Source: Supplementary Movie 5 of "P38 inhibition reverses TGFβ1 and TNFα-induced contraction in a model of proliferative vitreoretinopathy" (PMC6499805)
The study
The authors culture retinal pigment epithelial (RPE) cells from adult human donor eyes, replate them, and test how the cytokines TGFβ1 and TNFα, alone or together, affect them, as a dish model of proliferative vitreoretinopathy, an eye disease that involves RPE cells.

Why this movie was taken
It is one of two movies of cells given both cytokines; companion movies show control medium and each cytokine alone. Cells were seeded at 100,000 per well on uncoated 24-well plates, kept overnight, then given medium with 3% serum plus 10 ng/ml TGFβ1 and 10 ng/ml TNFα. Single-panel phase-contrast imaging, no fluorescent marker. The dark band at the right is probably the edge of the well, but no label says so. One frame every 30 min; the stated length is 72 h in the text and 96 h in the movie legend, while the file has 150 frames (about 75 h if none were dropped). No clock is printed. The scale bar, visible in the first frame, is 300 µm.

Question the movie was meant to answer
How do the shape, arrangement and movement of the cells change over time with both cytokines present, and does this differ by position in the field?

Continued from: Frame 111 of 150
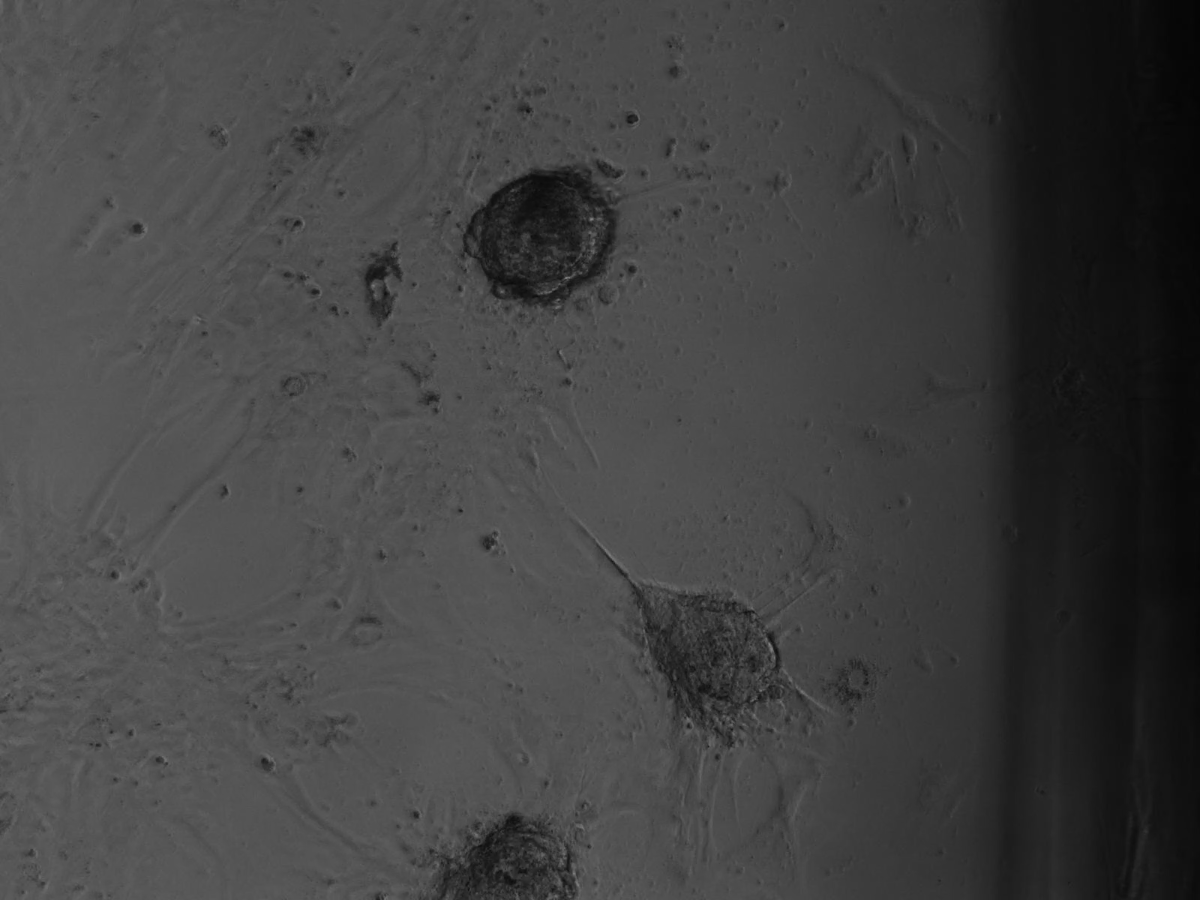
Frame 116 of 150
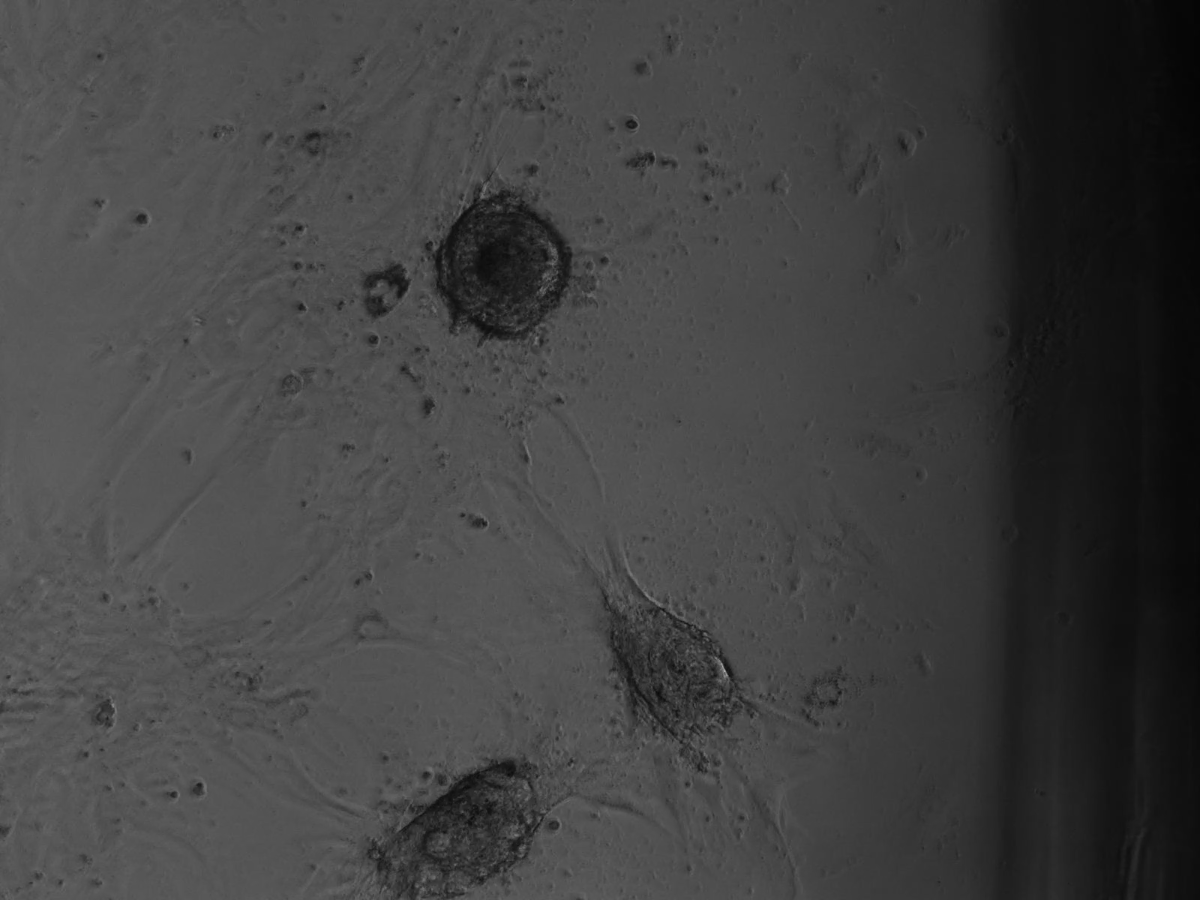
The three RPE aggregates keep moving inward between 55 and 57.5 h, but cells are also making contacts as tension breaks others. The upper spheroid travels mostly in the first hour, then slows as it tightens into a rounder body with a dark centre and distinct rim. This fits continued compaction; the dark centre probably reflects thickness, not proven cell death. Short processes at its border by 57 h suggest renewed anchorage or spreading.

The lower aggregate loses an edge-side strand and elongates along its inner cable. A spindle-like process beside that cable, with a free tip at 55 h, lengthens until it appears to join the aggregate by 57.5 h, so the inner connection is being rebuilt, not simply failing as my last note implied. A small edge-side group shifts with the aggregate, probably still tethered.

The third aggregate comes farther into view, stretched obliquely with strands toward the lower one. The inner layer stays largely flat, without its own aggregate.

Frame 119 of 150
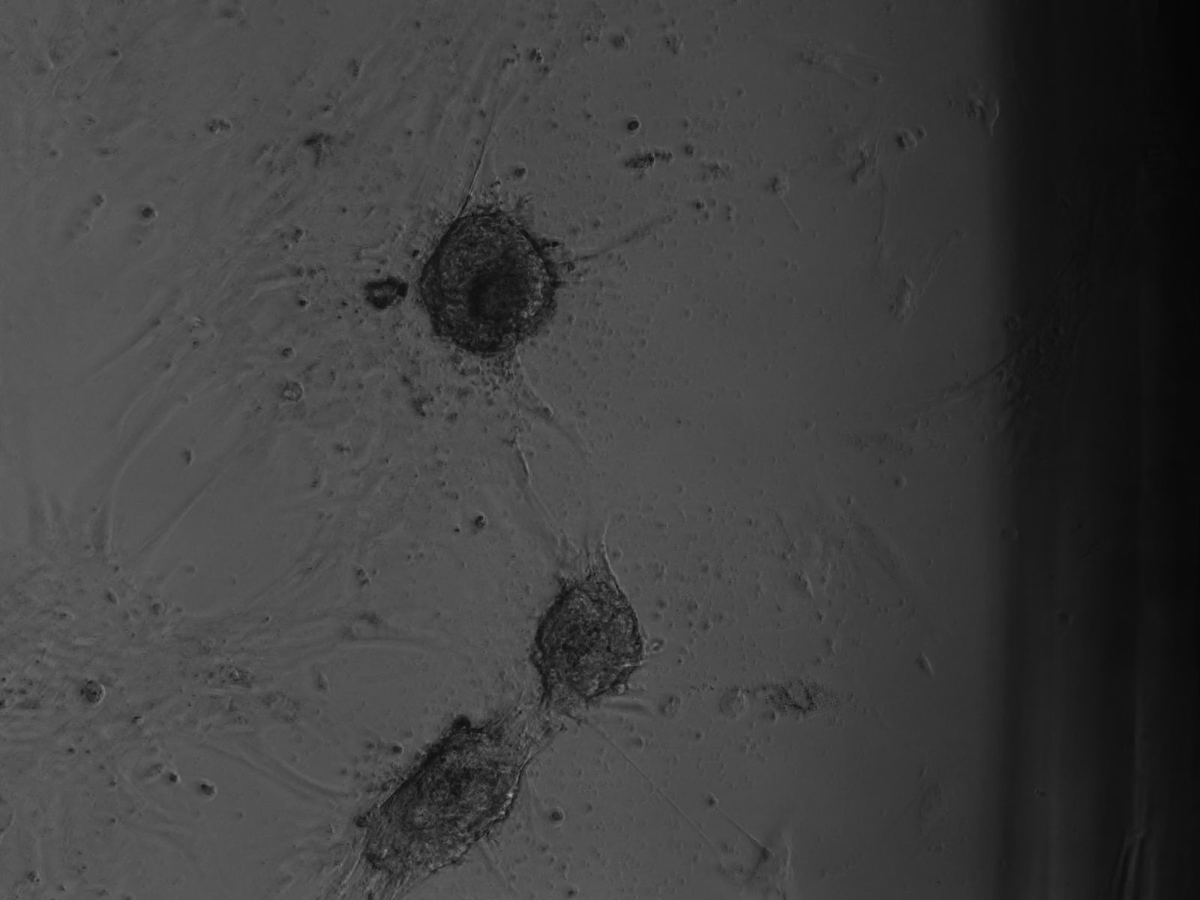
The lower and third RPE aggregates are being drawn together, as loose strands between them gather into a thick, short bridge. The lower aggregate makes its biggest move, about 80 µm, in the first half hour, when its edge-side anchor fails and it recoils inward, turning from a spindle into a rounder mass. This fits release of stored actomyosin tension. The small edge-side group now spreads out and stays behind, so its tether has been lost.

Two taut strands then hold the lower aggregate on its other flank until 58.5 h, and it slows. The thicker one is gone at 59 h, leaving a stub on the aggregate and probably a retracted remnant farther out, and in that same half hour the aggregate jumps about 50 µm more. One of its two inner threads also loses continuity by then, so the remaining links probably carry more load.

The upper spheroid creeps about 35 µm, narrowing its gap to the heavily pigmented body, which closes from an open ring of pigment into a compact clump. Longer radial processes now extend from the spheroid, one of them toward the edge. This supports renewed anchorage and suggests that some of its cells remain viable and able to spread.

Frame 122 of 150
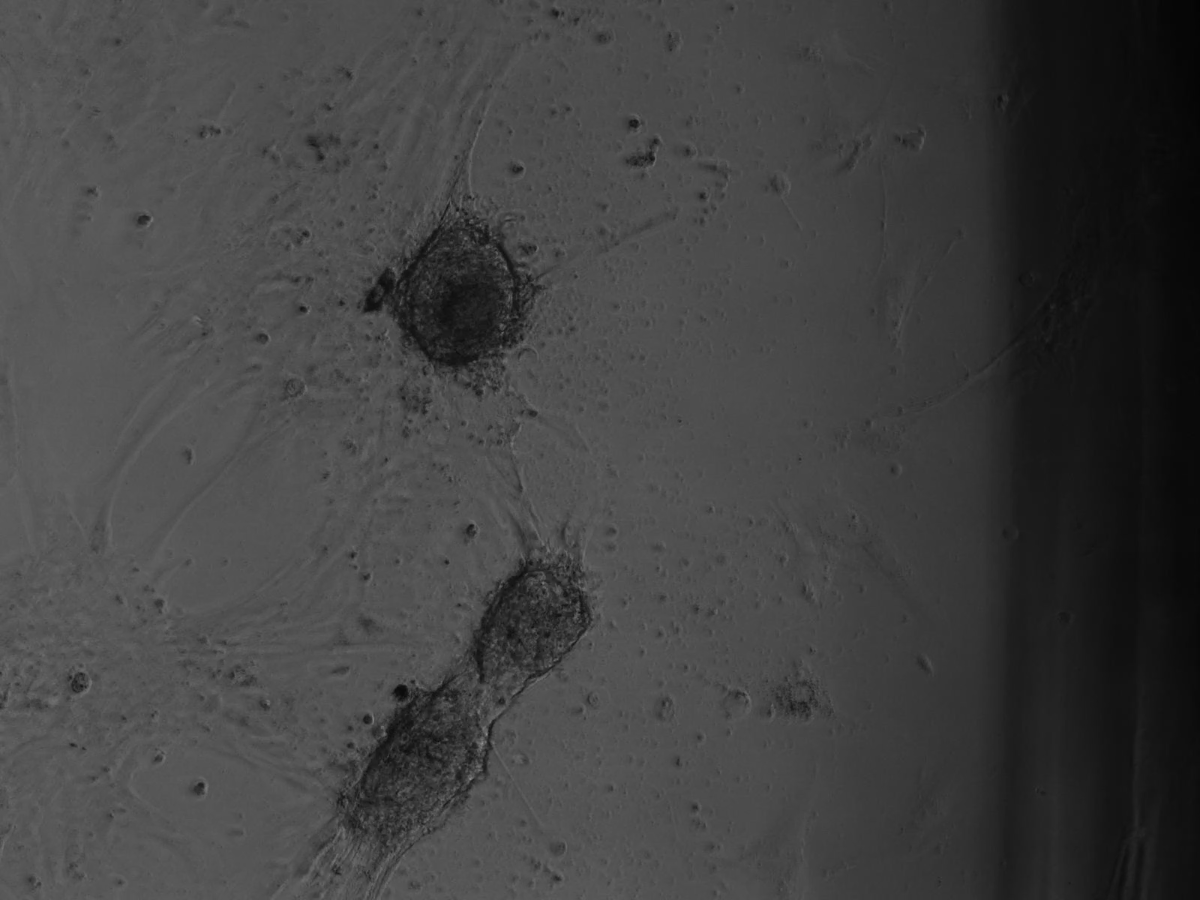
The lower and third RPE aggregates have become one continuous, waisted body between 59 and 60.5 h, as the bridge between them shortens and broadens. The lower aggregate's last taut thread on its edge-facing flank disappears in the first half hour, and it then makes its largest inward step, about 50 µm, before slowing. This again fits recoil from a lost anchor. A thinner thread from the base of the neck stays attached to the plastic throughout, so some edge-side anchorage remains. Both masses shift inward, and a smooth margin now runs along the edge-facing side of the neck, as expected for a shared surface under tension. Actomyosin contraction probably closes the gap, with cell adhesion and matrix holding it. The body stays elongated, presumably because strands still hold both ends, including several short processes now fanning toward the upper spheroid.

That spheroid also steps inward mainly in the first half hour and runs up against the heavily pigmented body of the inner layer, now a compact clump at its rim, then nearly stops. So a cell that had stayed spread among the inner cells is now touching the aggregate and may be taken up by it. The spheroid's outline draws to a point at the strand joining the inner cell streams, suggesting that its renewed processes carry load. The flat inner layer shows little change.

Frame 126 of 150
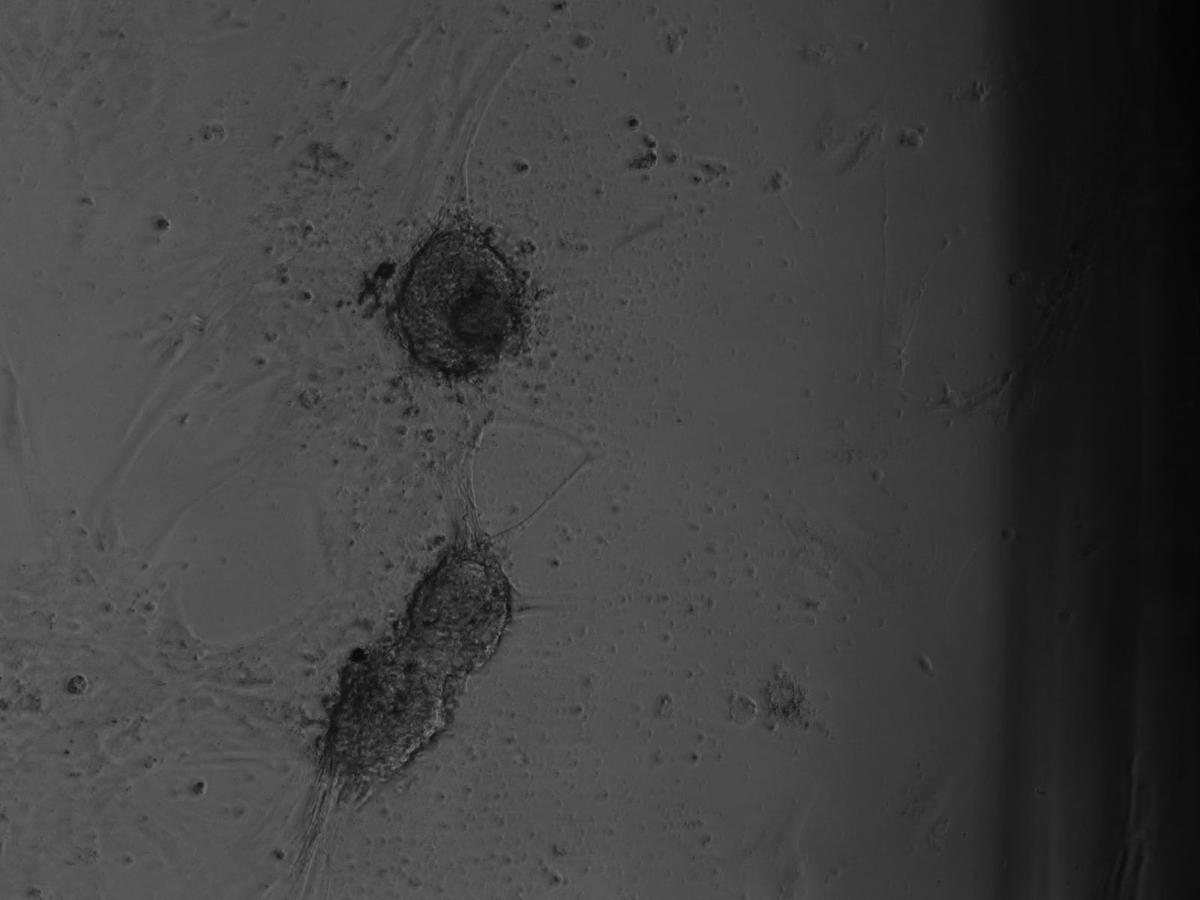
The lower and third RPE aggregates are closing up between 60.5 and 62.5 h, but they still read as two lobes. Their waist thickens and the body shortens, leaving a notch on each side. This fits continued actomyosin contraction with cells packing into the neck, as in other fusing spheroids. The mass is also pulled inward, fastest in the last half hour, carrying along a dark round cell that now sits at its border.

Its processes toward the upper spheroid gather from a fan into one taut bundle, while a separate thread draws out on the edge side. At the opposite end, its remaining strands narrow into a tight bundle, so tension is probably concentrating at fewer anchors.

The inner layer now changes too: a cleared area beside the mass acquires a sharp, rounded margin by 62.5 h, as the last step occurs. Its cells may be losing attachment or being pulled apart.

The upper spheroid barely moves. Its pointed outline rounds and its edge-side process loses continuity, suggesting that some of its renewed anchorage was temporary.

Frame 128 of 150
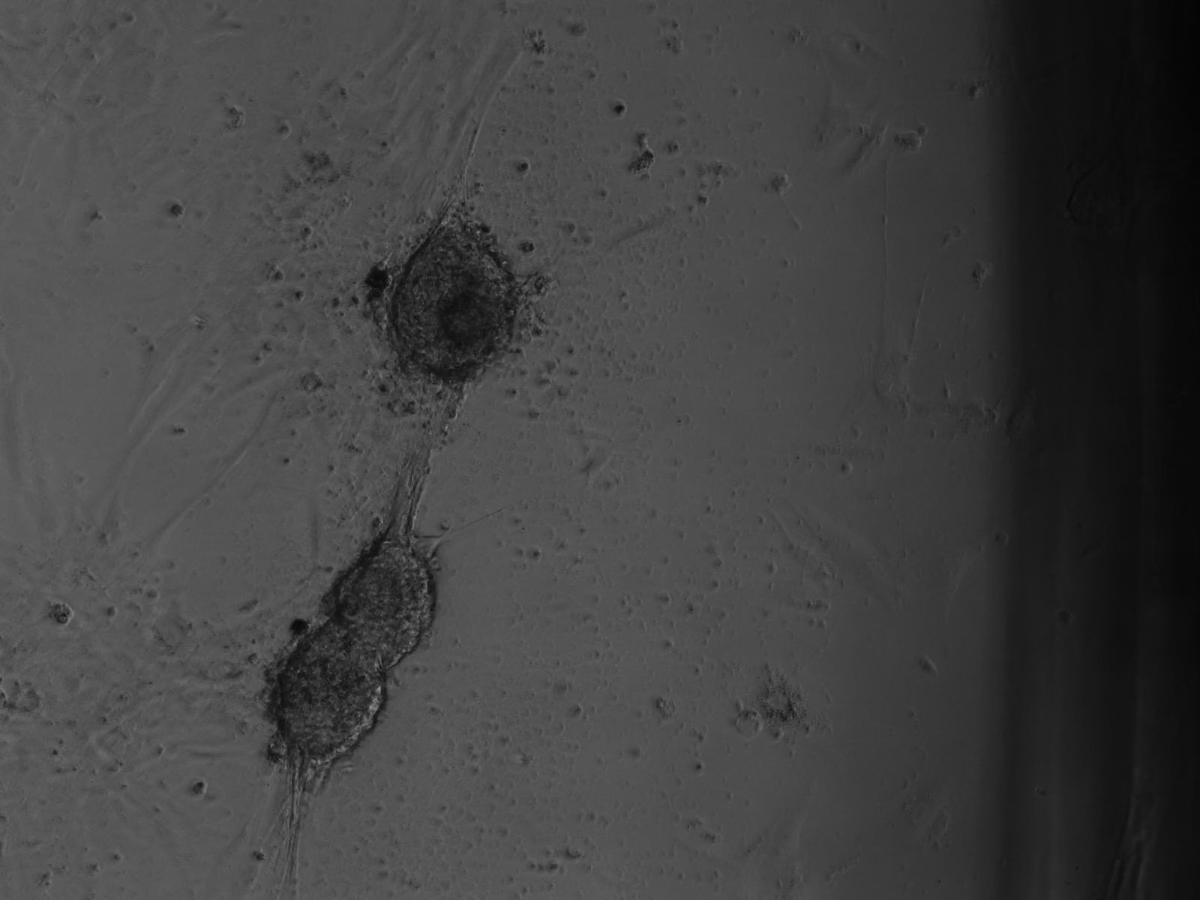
The fused RPE mass recoils inward as its remaining edge-side anchors give way, shifting the load onto its connection with the upper spheroid. It moves modestly in the first half hour, while the taut edge-side thread still holds, then much farther by 63.5 h, when that thread is reduced to a faint strand and the short flank processes are gone. This sequence fits release of stored actomyosin tension better than crawling.

The bundle between the two aggregates straightens and now reaches the upper spheroid, whose body stays nearly in place but is drawn to points at this bundle and at the opposite inner-stream strand. It is probably being stretched between the two, so its anchorage is still bearing load.

The fused mass stays two-lobed and no shorter, with a sharper notch on its edge-facing side; end-to-end tension may be opposing rounding. The rounded margin beside it fades as the mass moves inward, so that gap has not progressed to clear failure of the inner layer.

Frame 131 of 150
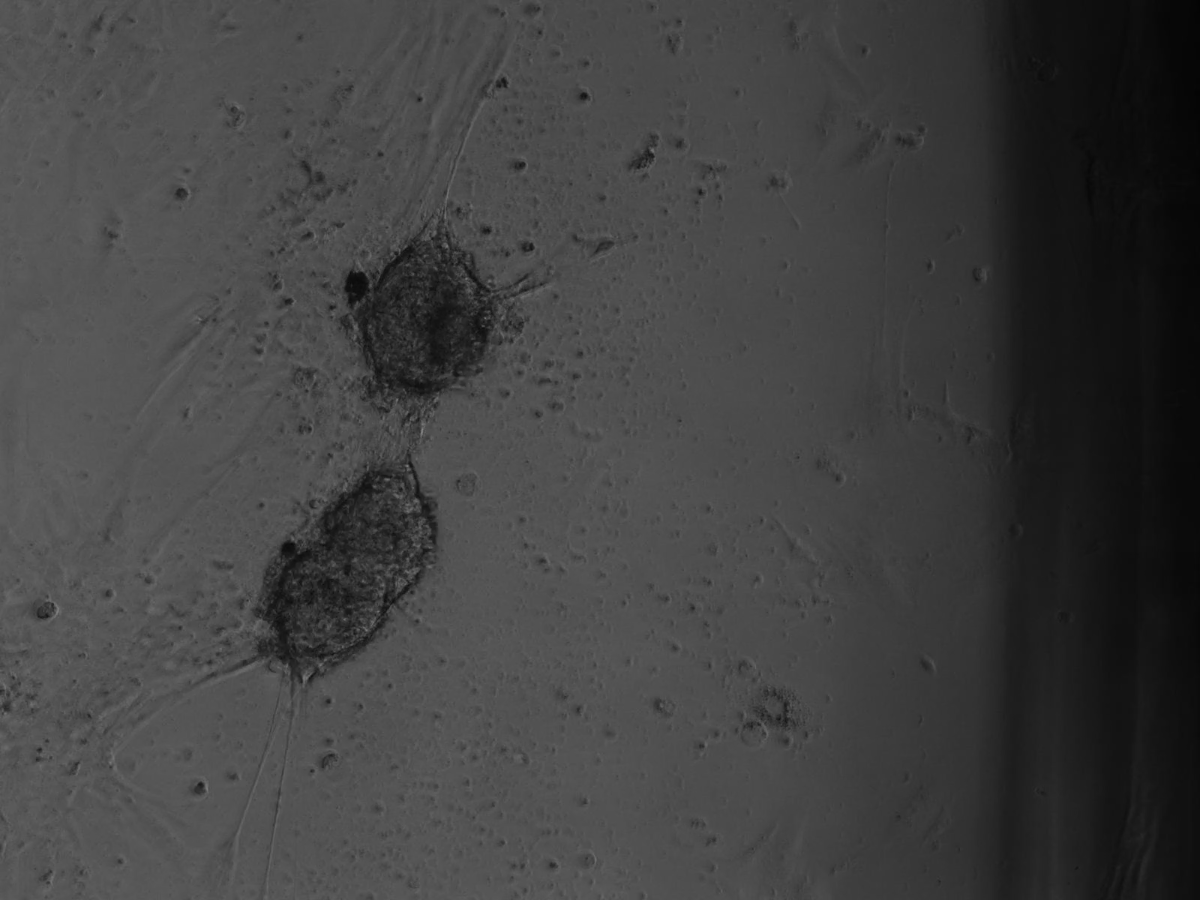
The fused RPE mass is being hauled toward the upper spheroid as its opposite anchors give way, and their gap roughly halves between 63.5 and 65 h. The mass creeps for an hour, then makes its largest step in the last half hour, when the tail bundle is reduced to two thin threads. This timing suggests recoil of stored actomyosin tension after lost anchorage. A strand to the inner cell layer becomes taut as a smooth arc opens between it and those threads, so the layer is probably taking over the load.

The link between the aggregates shortens and broadens, much like the earlier bridge before fusion, although they remain separate. The notch in the fused mass nearly fills, so its sharpening was temporary; lower end-to-end tension could permit this coalescence.

The upper spheroid shifts modestly inward, mostly early, while edge-side processes lengthen from it, further evidence that some of its cells can still spread.

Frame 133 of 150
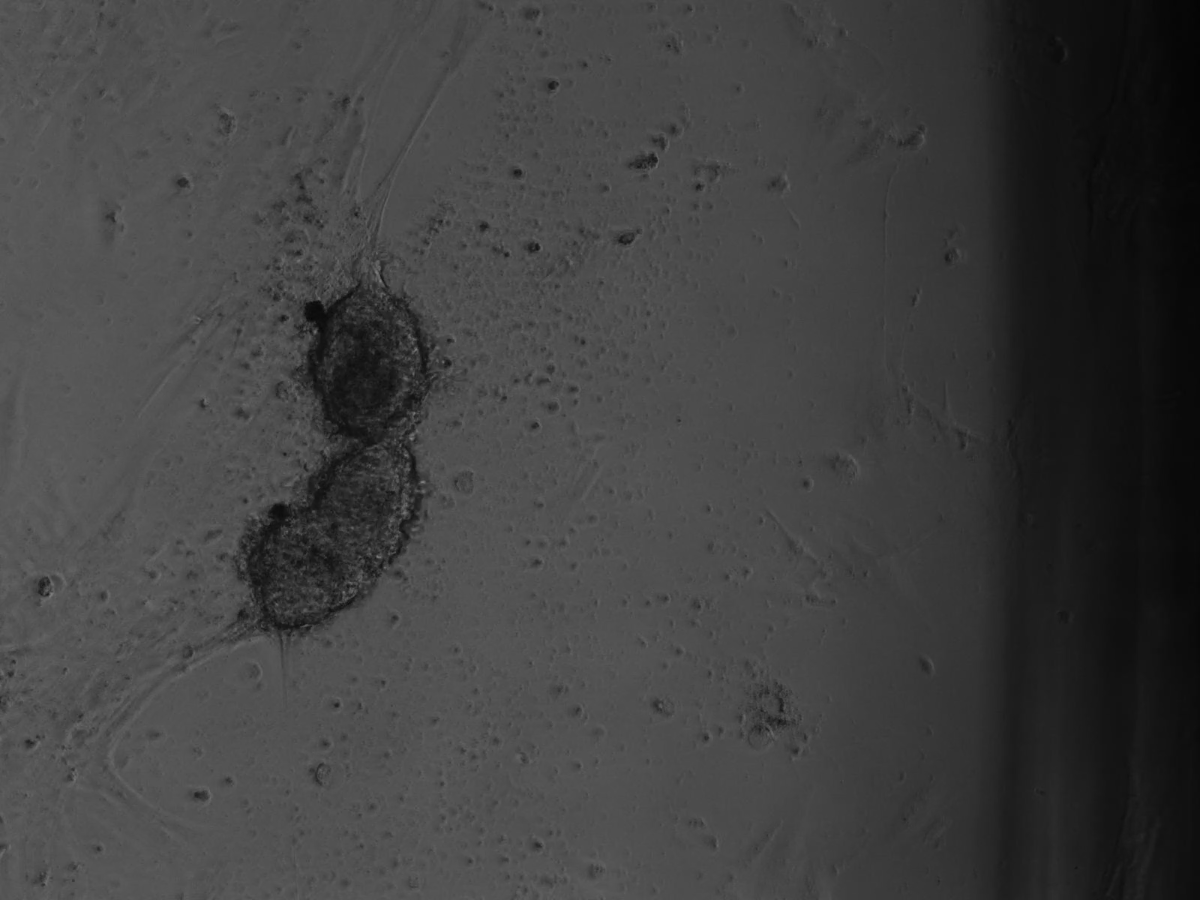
The upper RPE spheroid and the fused mass have been pulled into contact, forming a chain between 65 and 66 h, and this time the spheroid makes the decisive move. In the first half hour the mass loses both tail threads, leaving a short stub, and shifts modestly toward the spheroid. Meanwhile the spheroid loses its edge-side processes and shifts inward, becoming narrower with a darker centre. It then makes its larger step toward the mass, which barely advances, and the connecting bridge disappears into the contact. Shared actomyosin contraction probably closes the gap, with release of edge-side anchorage freeing the spheroid.

The chain is now held at both ends by the inner layer: lengthened strands splay from the spheroid to the cell streams, while a broad strand beside a smooth arc holds the mass. This tension probably opposes rounding. A sharp constriction marks the new junction, so the bodies have met but not yet merged. The mass's inner-side notch, holding the dark cell, deepens again, so its coalescence remains incomplete.

